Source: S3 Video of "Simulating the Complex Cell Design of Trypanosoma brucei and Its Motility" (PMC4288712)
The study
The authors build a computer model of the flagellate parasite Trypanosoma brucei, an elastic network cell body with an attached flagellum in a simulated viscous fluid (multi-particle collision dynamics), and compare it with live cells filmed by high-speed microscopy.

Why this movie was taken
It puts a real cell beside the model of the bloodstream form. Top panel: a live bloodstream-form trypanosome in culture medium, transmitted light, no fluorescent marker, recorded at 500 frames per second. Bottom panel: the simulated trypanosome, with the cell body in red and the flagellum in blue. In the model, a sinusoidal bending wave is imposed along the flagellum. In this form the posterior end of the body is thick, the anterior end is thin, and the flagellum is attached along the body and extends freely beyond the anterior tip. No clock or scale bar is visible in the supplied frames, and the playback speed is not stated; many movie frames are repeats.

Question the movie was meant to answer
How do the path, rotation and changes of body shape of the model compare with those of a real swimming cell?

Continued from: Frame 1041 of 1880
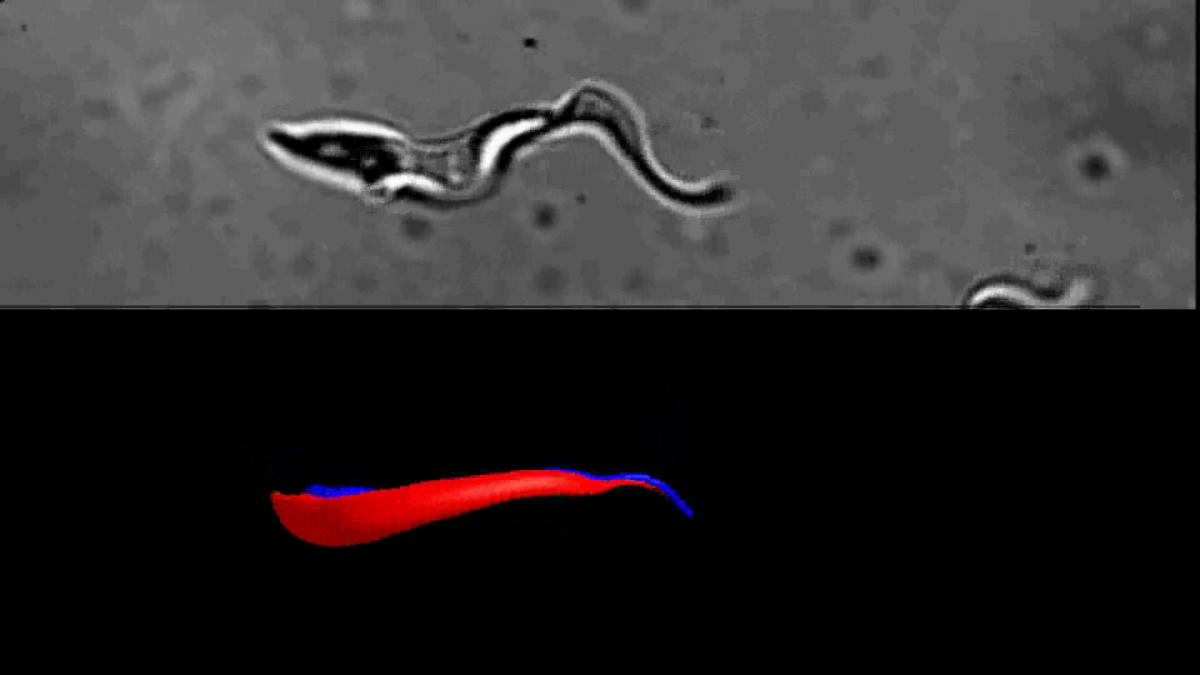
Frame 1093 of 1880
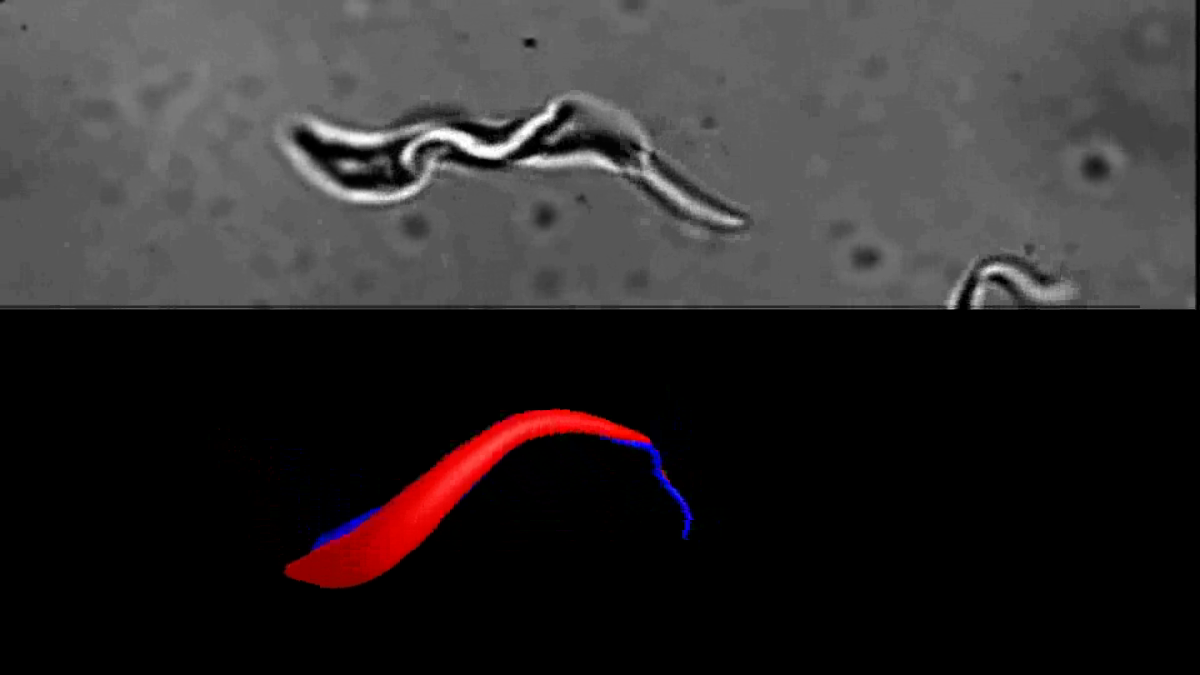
Both swimmers pass about one beat from the anterior tip toward the base. The live tip curls up, folds into a tight hook and then swings out straight, while the crest behind it shifts back and flattens into the mid-body. In the model, a mid-body crest fades, then a new one forms at the slender anterior and deepens backward as the free flagellum trails and re-bends.

A sharp, sinuous line now crosses the live body from edge to edge. It is probably the attached flagellum on the near face, although a body fold could look similar. Its bends are tighter than the body's outline, supporting the idea that the stiffer body smooths the wave.

The model's flagellum again shows on opposite edges of the posterior and mid-body, so it crosses behind. This repeats the sequence before frame 725 and fits continued rolling, with the returning bow adding to the beat.

The posterior end and the body's centre move forward by only about three percent of a body length in both swimmers, so any true advance over this beat is small and similar in the two.

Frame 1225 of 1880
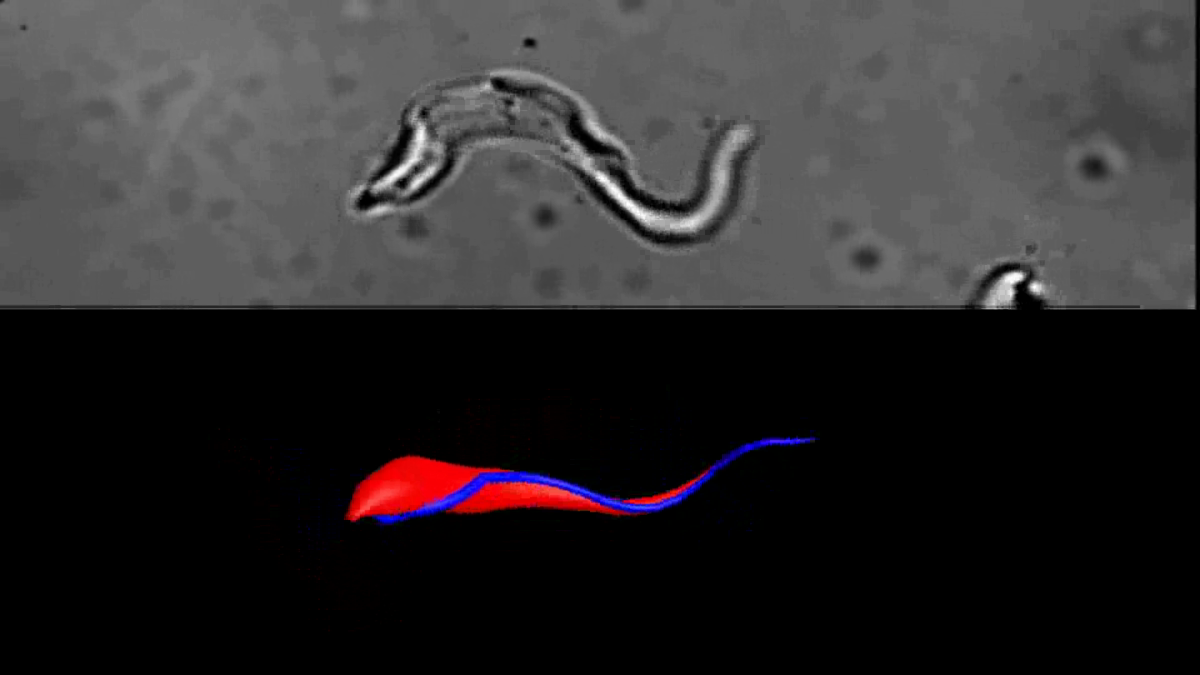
Rolling continues in the model, while the live cell's slower arch persists beneath a fast tip beat. The model's flagellum comes from behind the posterior along the concave edge onto the near face, and the deep bow then flattens as the posterior shortens and rounds. This matches frames 477 and 897, so the body has probably turned about once more. The roll seems fairly regular, at roughly 400 movie frames per turn, which spans about nine of the model's beats.

The live anterior hooks one way and then the other, and each bend moves back into the mid-body, a little over two beats from tip to base, yet the thick body stays bowed. Its posterior end swings to the concave side and tapers, the mid-body becomes broad and pale, and the sinuous line shifts back and fades. This fits a flattened body turning with its flagellum, although a backward-moving bend could also shift the line.

The live posterior gains about a seventh of a body length and the body's centre about a tenth, while the tip gains little because it ends hooked, so arching exaggerates a modest true advance. Both model ends move forward, suggesting a modest true advance, with straightening exaggerating the tip's gain.

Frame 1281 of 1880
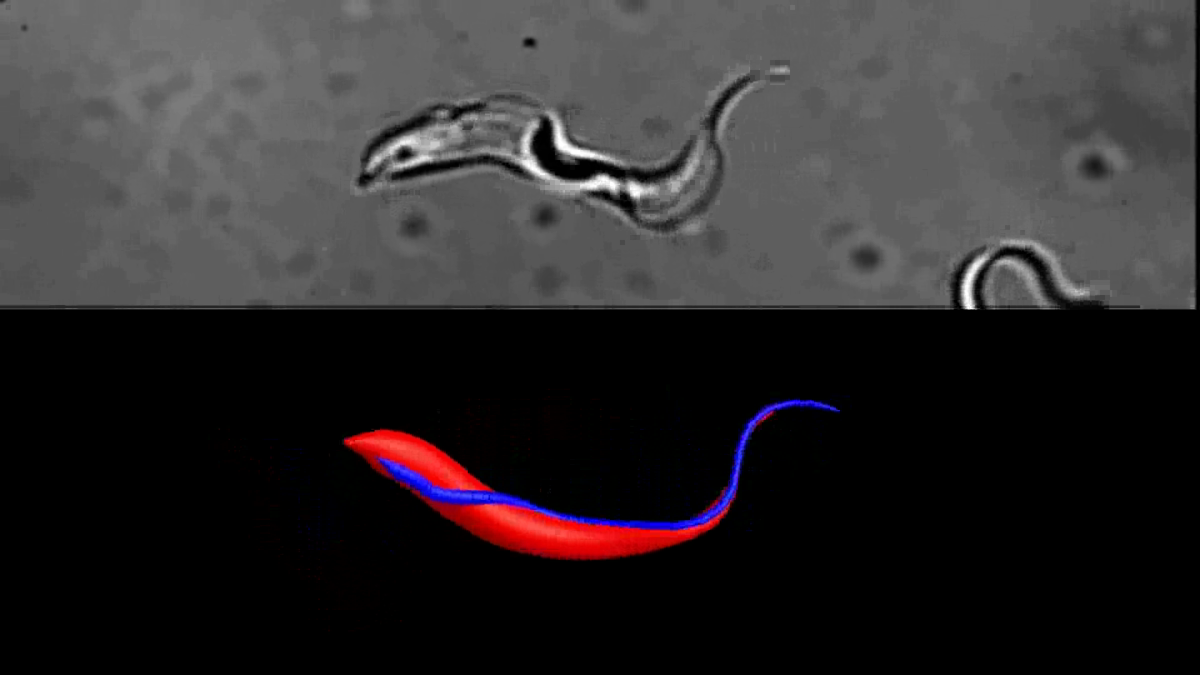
Both swimmers carry about one beat from the anterior tip toward the base. In the live cell, the anterior trough shifts back into the mid-body while the tip swings over and forms an opposite crest. That crest then moves back and flattens as a new trough forms ahead of it. In the model, a bend likewise passes into the body while the free flagellum straightens and bends again.

The model's flagellar base moves from the edge onto the near face as the posterior swings up and lengthens. A broad bow reopens, repeating the sequence after frames 477 and 897 and supporting a body curvature carried around by the roll.

The live posterior arch relaxes into a straighter spindle, and the anterior becomes broad and pale with a thin extension, probably the free flagellum. A dark band sharpens across the mid-body, perhaps a twist or fold between regions turned differently. This suggests that the live body does not roll as one rigid unit, though bending out of focus could contribute.

Neither posterior advances, so the tips gain reach mainly by unfolding.

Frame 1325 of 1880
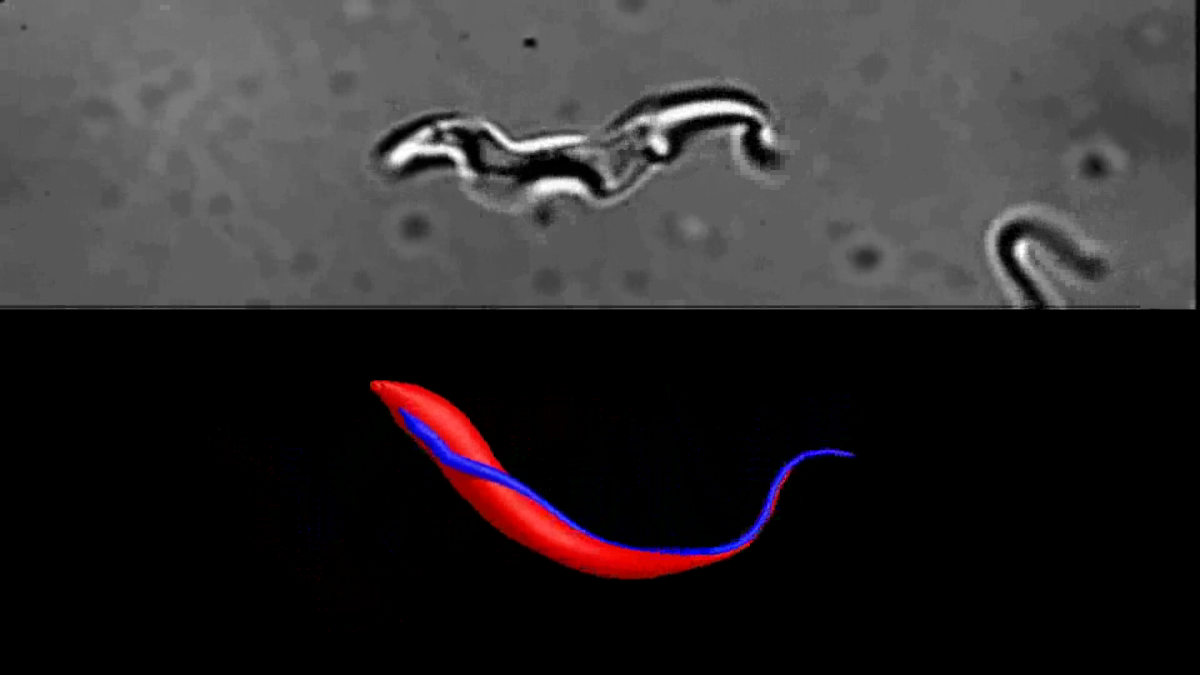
The live cell passes a bend from its anterior well into the thick posterior. The anterior trough shifts back through the mid-body and flattens as the thin end swings straight, then an opposite crest forms behind a newly hooked tip. The dark band moves toward the posterior with this trough, so it more likely marks a travelling bend or fold than the fixed boundary between differently turned regions I suggested. The straight posterior spindle quickly narrows into a hook as the wave arrives, although rolling may add to this. The posterior end draws slightly forward and the tip ends little further ahead, so much of this is shortening.

The model completes one beat: a bend passes from its slender anterior into the body, and the anterior returns to its starting shape. Its posterior swings up and the bow deepens as the flagellum still crosses the near face, so it has rolled little. Both ends creep forward. Another live cell, probably also a trypanosome, hooks similarly at the field edge, so such sharp bending is not unique to the first.

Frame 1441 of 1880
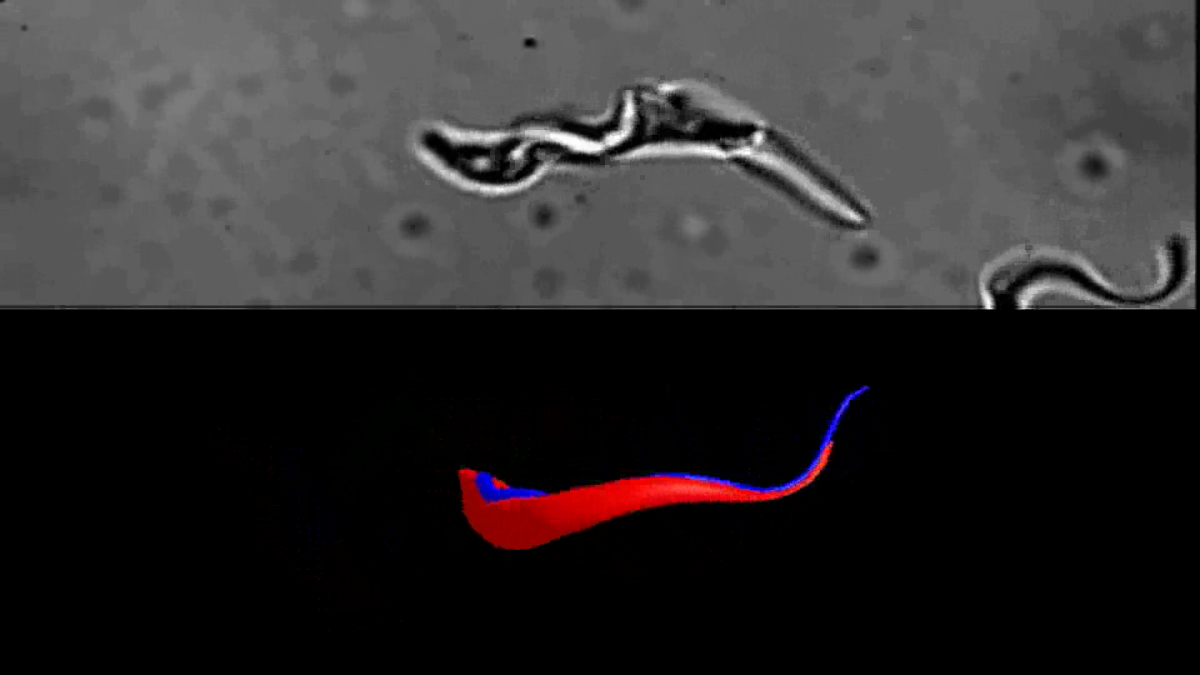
The live cell probably makes a small true advance here, carried by about two clear tip-to-base beats. Its tip swings out and hooks; the crest this makes then shifts back and broadens over the mid-body as an opposite bend forms ahead of it. Compared with the earlier moment when the tip was also extended, both ends finish about a tenth of a body length further forward, so unfolding alone is unlikely.

The live posterior hook first straightens into a tapered spindle, then bows the opposite way. Meanwhile, the sinuous line, probably the attached flagellum, reappears across the mid-body, and the anterior ends as a straight, broad rod. This fits rolling, although the passing wave could also bend the posterior.

The model's flagellum slides from the near face toward the concave edge and the bow flattens, as before frames 677 and 1041, supporting another roll. An S-bend again crosses its thick body as the wave passes. Its posterior shifts forward but looks shortened, while the tip gains almost nothing, so tilting exaggerates that shift; the body's centre also moves forward, so part of it is probably true advance.

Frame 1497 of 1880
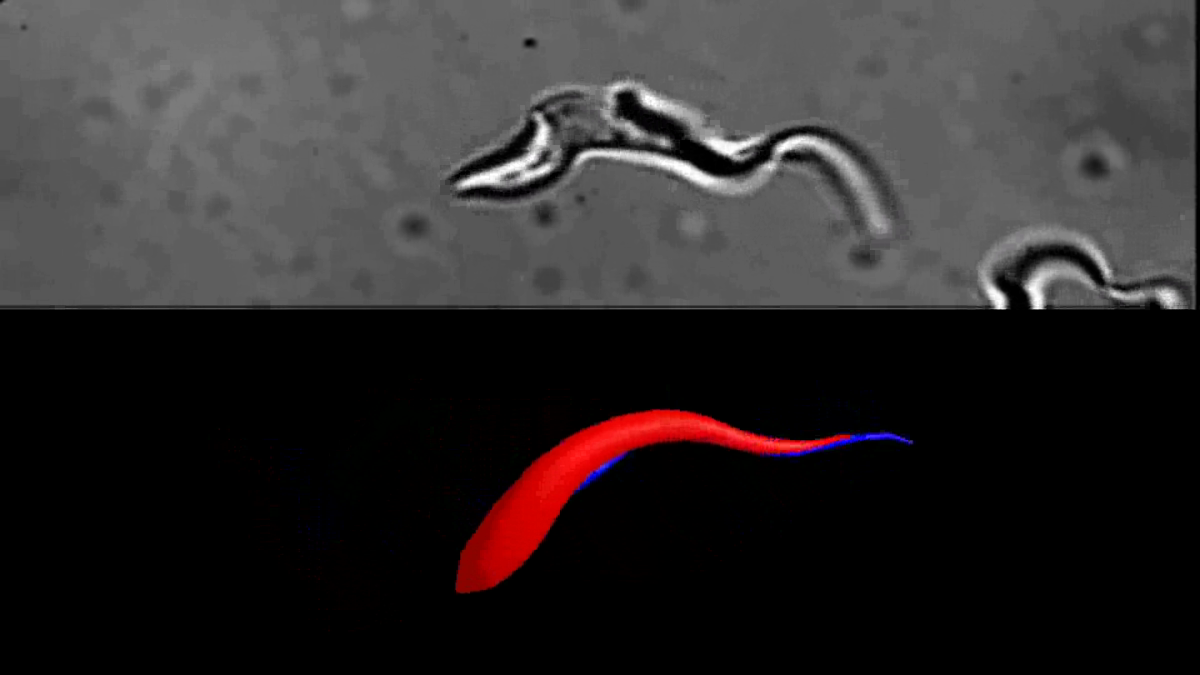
Each swimmer passes about one beat from the anterior tip toward the base. The live tip hooks up, and the trough this makes deepens and shifts back toward the mid-body as the tip swings over into an opposite crest. The sinuous line and the dark band behind the trough both move toward the posterior, which supports a travelling bend or fold, while the broad pale mid-body and the change from blunt to tapered posterior also fit rolling. Both ends gain roughly a fifteenth of a body length although the tip is again curved, so a small true advance is likely.

In the model, an anterior trough flattens into the body and another forms ahead. Its flagellum crosses behind the body, as at frames 725 and 1093, supporting another roll at the earlier pace. The flattened body then bows abruptly while the flagellum's course changes much less, so a flagellar bend probably adds to the curvature revealed by rolling. Its posterior recoils and recovers without net advance; the tip gains mainly by extending.

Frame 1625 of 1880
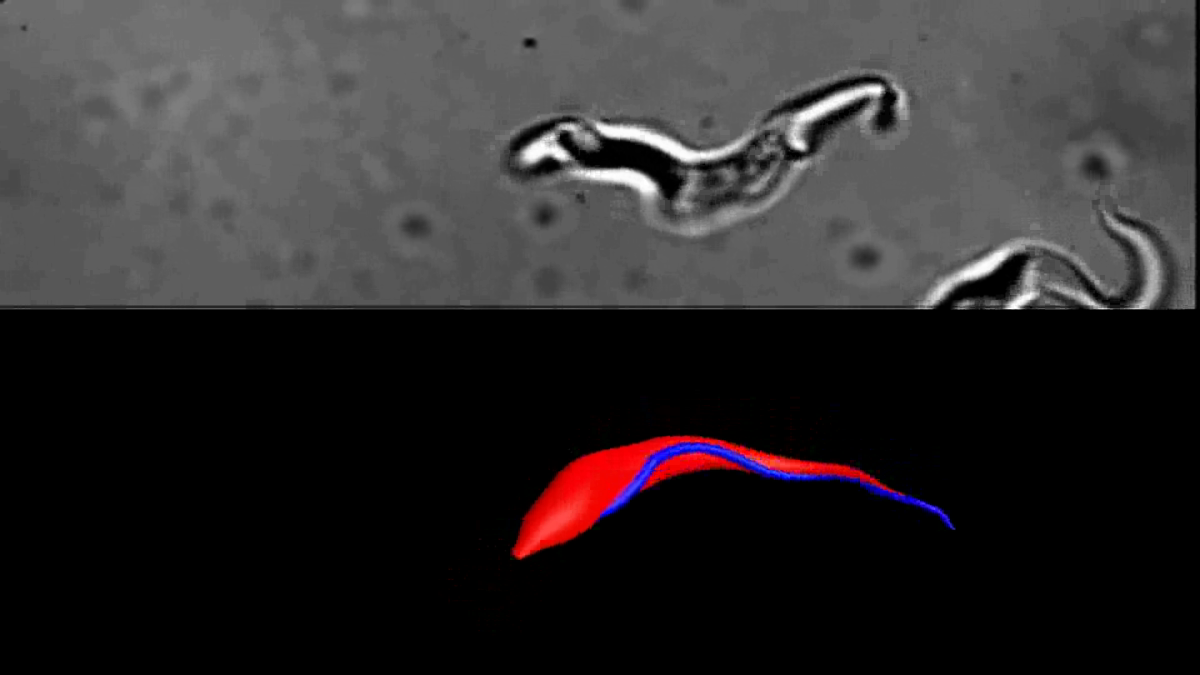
The live cell pulls its posterior forward mainly by shortening, as about two tip-to-base beats pass into its thick body. Its tip hooks and then swings out extended, while the trough behind it shifts back to the mid-body and broadens there; the crest on the posterior side of this trough is driven into the thick end, whose taper curls into a short, rounded hook. The tip then folds over the opposite way. The posterior gains about a tenth of a body length but the tip very little, so any true advance is small. The mid-body also turns broad and granular, which fits rolling of a flattened region but could be defocus.

The model's flagellum comes from behind the body along the concave edge onto the near face as the posterior shortens, about 400 movie frames after it last did so, supporting a regular roll. Its bow first sharpens abruptly, then flattens, and about three crests move back from the slender anterior. Both model ends move forward by about a tenth of a body length, suggesting a modest real advance, though tilting exaggerates the posterior's share.

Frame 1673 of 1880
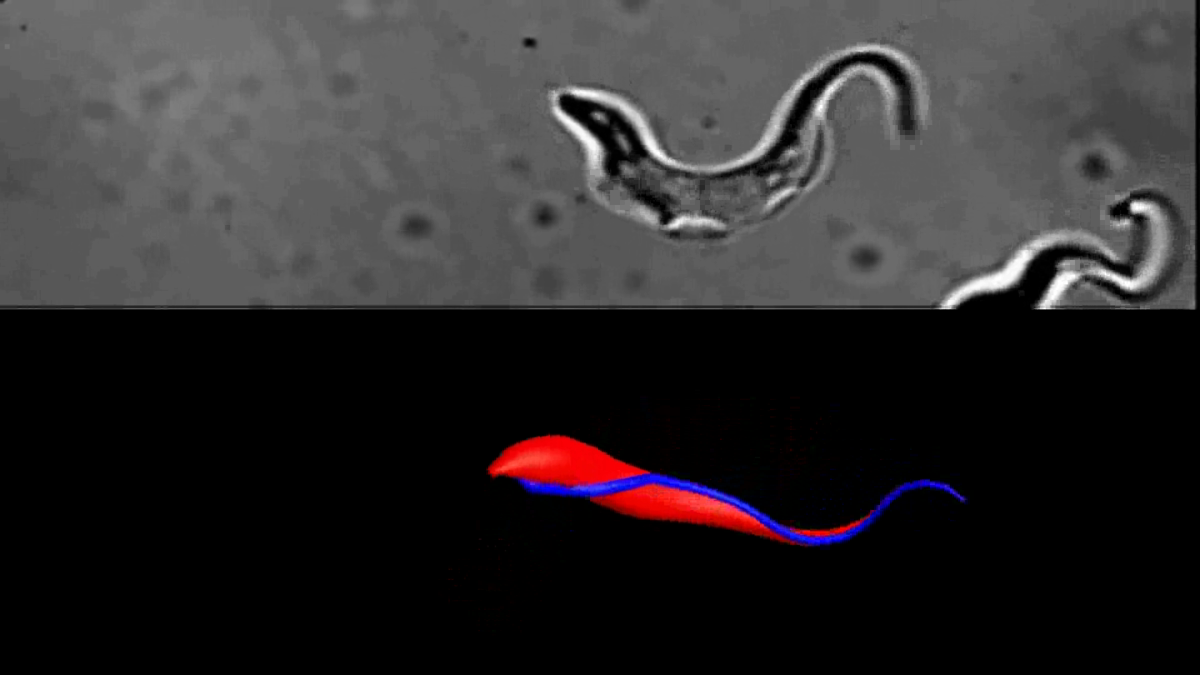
Both swimmers pass about one beat from the anterior tip toward the base, and the live body becomes a deep U. The live tip unfolds and swings up while the crest behind it shifts back and fades. The trough ahead then appears to merge with the persistent mid-body trough, and a new crest forms as the tip curls over. Slow body curvature and flagellar bend probably add here, as I suggested for the model. A fine line along the convex edge, partly standing off the body, is probably the attached flagellum or a thin fold carrying it.

The posterior hook opens into a tapered end, which fits rolling or unbending. That end gains about a tenth of a body length, but the tip finishes almost level, so this is mainly arching.

In the model, a crest moves steadily from the slender anterior into the thick body, followed by a deepening trough. The bow collapses and the posterior swings up, as after frame 1225, supporting the regular roll. Its posterior drifts slightly backward while the tip barely gains, probably lengthening and recoil.

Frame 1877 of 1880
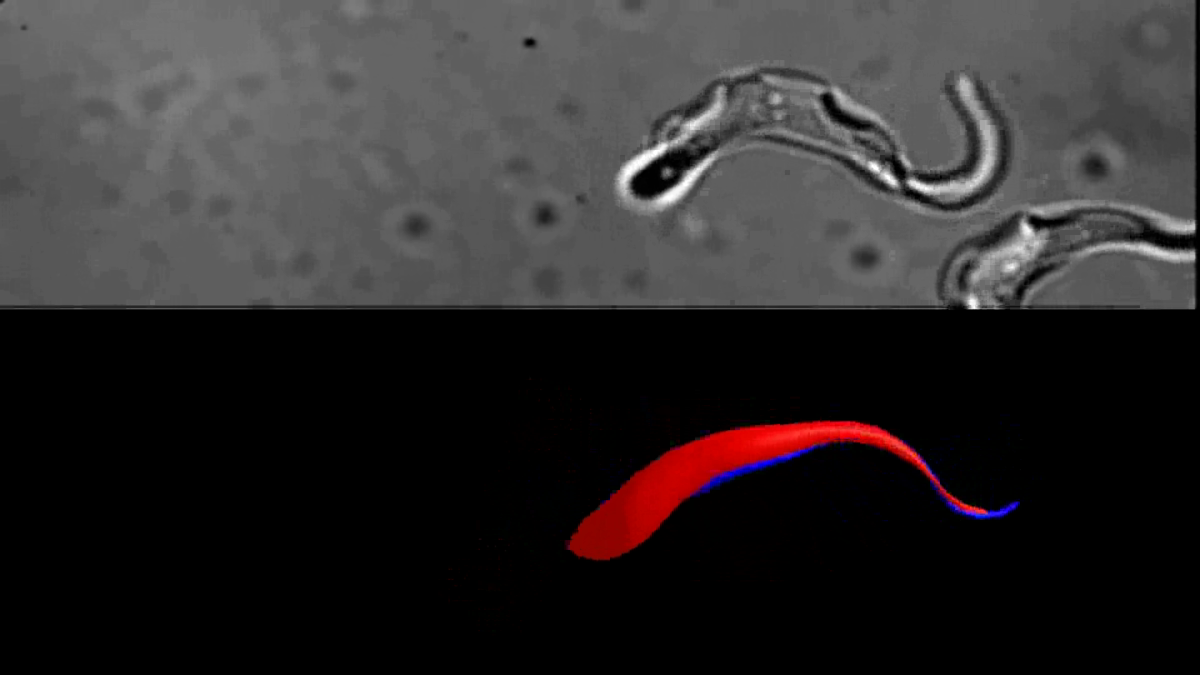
Rolling and beating together turn both swimmers from a U into an opposite arch, and both advance. The live U opens as about three bends run from the tip back into the body, the last of them lying as a broad mid-body arch. The upswung posterior drops to a rounded, ringed end while the mid-body turns pale and granular, as before frame 897, supporting about half a roll. The sinuous line, probably the attached flagellum, also crosses from the convex toward the opposite edge. The extended tip overlaps the neighbouring cell, then hooks away; contact cannot be told from crossing at another depth. Both live ends and the body's centre gain roughly a sixth of a body length between similarly folded shapes, so unfolding is an unlikely cause.

The model sends back four or five bends. Its bow deepens, then reverses as its flagellum passes behind the body, about 380 movie frames after it last did so, supporting a regular roll. Its posterior gains slightly more than its tip. The model reproduces slow, rolling travel, while the live cell bends more sharply.

